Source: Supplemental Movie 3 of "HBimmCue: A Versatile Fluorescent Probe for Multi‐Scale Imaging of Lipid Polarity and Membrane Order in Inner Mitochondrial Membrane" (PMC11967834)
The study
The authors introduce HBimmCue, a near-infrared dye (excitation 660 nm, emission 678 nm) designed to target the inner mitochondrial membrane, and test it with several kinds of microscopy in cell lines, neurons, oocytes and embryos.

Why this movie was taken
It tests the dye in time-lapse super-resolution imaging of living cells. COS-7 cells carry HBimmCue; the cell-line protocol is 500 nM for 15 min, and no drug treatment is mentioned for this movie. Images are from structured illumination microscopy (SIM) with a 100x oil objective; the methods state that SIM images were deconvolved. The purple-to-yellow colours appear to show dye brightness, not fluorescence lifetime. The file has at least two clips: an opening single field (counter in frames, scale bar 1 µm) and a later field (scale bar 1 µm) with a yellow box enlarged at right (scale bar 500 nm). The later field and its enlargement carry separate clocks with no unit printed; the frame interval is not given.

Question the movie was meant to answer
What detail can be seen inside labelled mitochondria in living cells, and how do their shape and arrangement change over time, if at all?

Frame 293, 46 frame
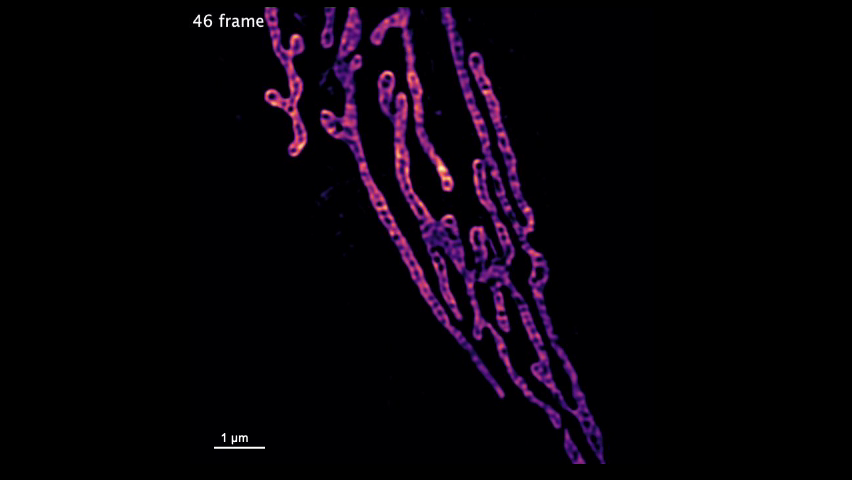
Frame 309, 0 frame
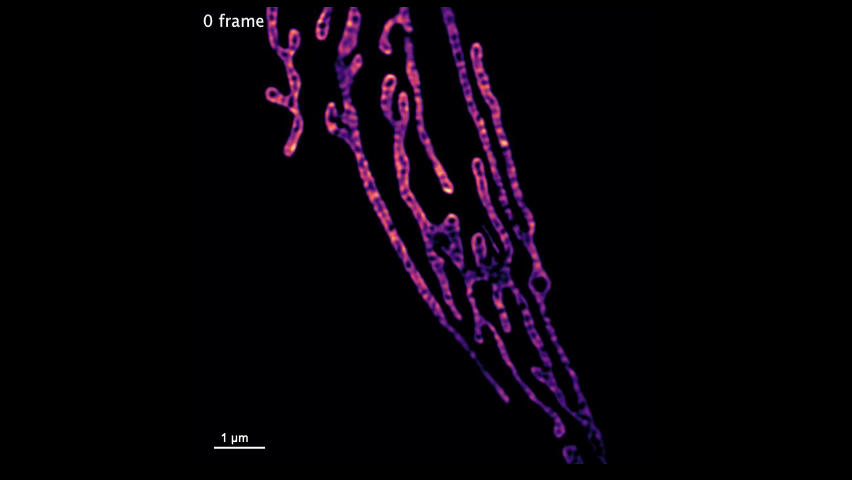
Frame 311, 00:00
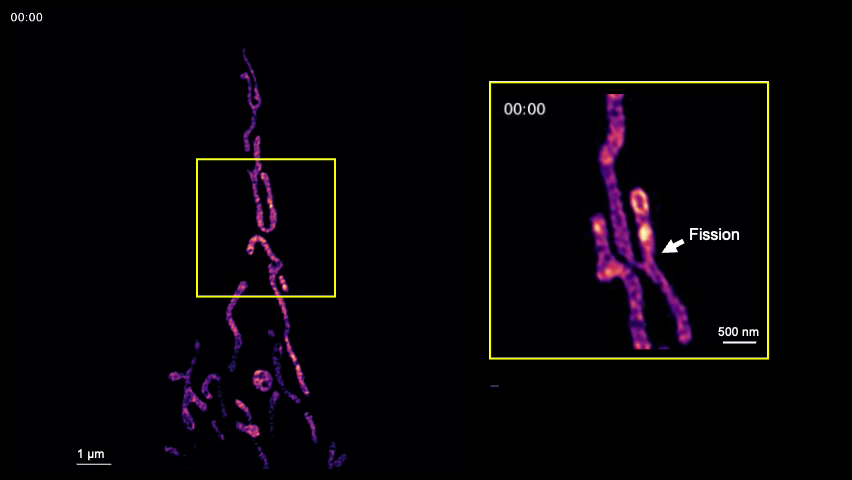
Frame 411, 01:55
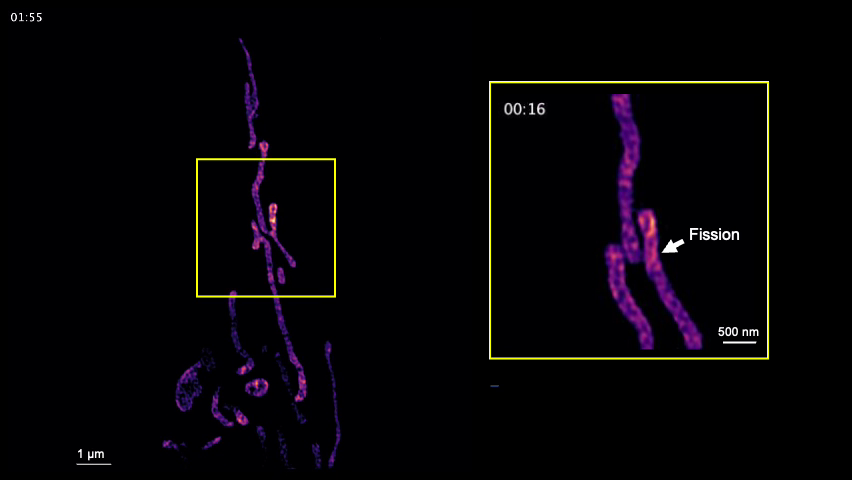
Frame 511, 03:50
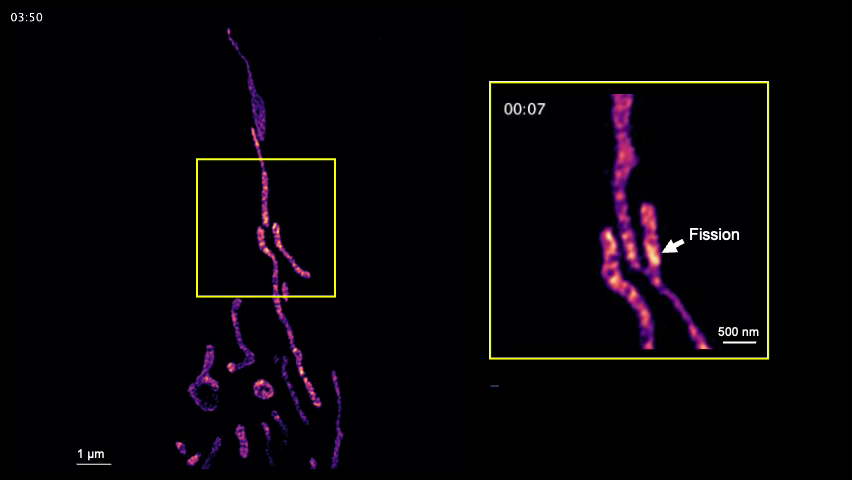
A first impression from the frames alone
The pulled-out arm refills before the division completes. The arm is at its thinnest around enlargement 00:05, is clearly thicker by 00:08 and is near full width by 00:12. The two strands are still linked by a faint bridge then, and the clear break comes at 00:14-00:15. If tension along the arm triggered the cut, the arm should be thinnest just before the break. The order seen here suggests (inference) that pulling formed the three-way junction and then eased, and that local constriction finished the division. The fast widening also implies that membrane and matrix flowed into the arm past the junction while the neighbouring link kept narrowing, so the two limbs of one junction behaved in opposite ways. Caution: dim frames look smoother and wider throughout the enlargement, so some of the widening may come from focus or reconstruction. The arm remains thicker in the bright frames at 00:19 and 00:23 than at 00:05.

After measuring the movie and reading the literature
Pulled mitochondrial arm shortens before its link breaks
In one dividing mitochondrion, a thin side arm was longest and thinnest about ten images before the neighbouring link first showed a gap; it then drew back by more than a third and thickened, though roughly a third to 60% of that thickening also appeared in undivided strands.

The tests this claim most needs, raw images, a force or DRP1 marker and more divisions, cannot be run here. What follows describes one division in one COS-7 cell (1 of 1).

A thin arm hangs from a three-way junction whose other link is marked 'Fission'. The first reader saw the arm thicken before that link broke and inferred inflow after pulling eased. Several measurements count against a strong version. Images alternate between sharp and soft, and arm and undivided strand vary together (r=0.77). The quoted images 5, 8, 12 and 16 compare one sharp image with three soft ones. From image 5 to 12, 36-60% of the widening also appears in controls. In soft images the arm/control ratio is flat at 0.73-0.78 until image 12, and image 5 is at the resolution limit.

Some widening remains. Sharp images show 68 to 144 nm between images 5 and 13, with the control ratio rising from 0.43 to 0.60; the ratio reaches about 1 only at images 14-16, as the link breaks.

The enlargement crops off the arm's tip. Registered to the full field, the tip shows that the arm was longest (1743 nm) at image 5 and had retracted to 1075 nm by image 12. Width and length changes oppose each other before the break (r=-0.76; -0.70 without the peak steps; opposite sign in 14 of 20 overlapping pairs). Half-maximum arm area shows no trend between images 5 and 13. The fixed-threshold measure rises in sharp images, so an inflow of tens of percent is not excluded. The body shortens when the arm lengthens, but this rests largely on two images (r=-0.77, or -0.40 without them). Body plus arm area has no trend in soft images and a small rise in sharp ones.

The order is seen: greatest stretch, first gap ten images later, renewed contact or overlap at image 16, lasting separation from image 18. It counts against rupture at peak stretch, not against tension acting earlier. That the pull eased, and what cut the link, are untested.

The paper reports tubulation and fission here; the passages read contain no such measurement, and Figure S9 could not be opened. The nearest paper opened, PMC10998583, already describes tubules pulled from a body that retract or divide. What is left is one case of a retracting limb beside a separating one, unrepeated in the two other movies opened, which cannot resolve it.

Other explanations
1. Inflow past the junction is the main cause of pre-break widening (first reader). Against: 38% shortening and flat half-maximum area. For: fixed-threshold sharp area rises about 30%; the jitter range allows about 3% per image or more. About 18%.

2. Focus or reconstruction is the main cause. For: 27-60% of the widening over i=5 to 8 or 12 is shared with controls, soft ratios flat, i=5 at the resolution limit. Against: tip retraction does not depend on width, and sharp-image widening exceeds that of the controls. About 15%.

3. Earlier tension prepared the cut, with delay. The peak precedes the first gap by ten images (50 left-clock units). This is compatible with the best explanation; the order counts only against instant rupture at peak stretch. Not testable without force or DRP1 markers.

4. Contact or overlap instead of fission. i=16 shows renewed contact or overlap, and one membrane dye in one plane cannot prove luminal continuity. Separation lasts from i=18 to at least i=25. About 10%, independent of the widening question.

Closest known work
Nearest: PMC10998583 (opened), tail-autotomy fission, partly in COS-7. Pulled tubules drag membrane from the body, then are retrieved (most) or divide (19.5%) at the junction or along the tubule; sustained pulling favours fission. Same: tubule drawn from a body, membrane exchange, retrieval. Left as new: one case where the arm retracts while another link of the same junction separates, with a width, length and area course; the passages read give none before a cut.

PMC7478960 (opened): KIF5B-driven tubules extend and retract, 80-350 nm, and can thicken. Same: width range, thickening. Differs: not tied to division of a neighbouring link.

PMC11920102 and PMC12778047: search abstracts only, not opened; tubulation with fragmentation, and tension-based scission in general.

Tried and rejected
- Integrated arm brightness: too noisy; junction cut and per-image display scaling dominate.
- First body tracker lost the strand on several images; replaced in a check.
- First row-width script failed; fixed in a check.
- Later passes of the enlargement: repeats, not independent.
- My earlier statement that body plus arm area shows no trend: withdrawn for sharp images.
- Mid-strand width at i=9-13 is inflated by a side bulge, lowering the two-strand ratio; the left-strand-only ratio was added. It gives sharp 0.45,0.58,0.49,0.70,0.69 for i=5-13, a somewhat larger pre-break rise.
- Odd/even is an imperfect sharp/soft label: field medians average 85 and 76 and overlap.
- S1 and S2: too coarse.

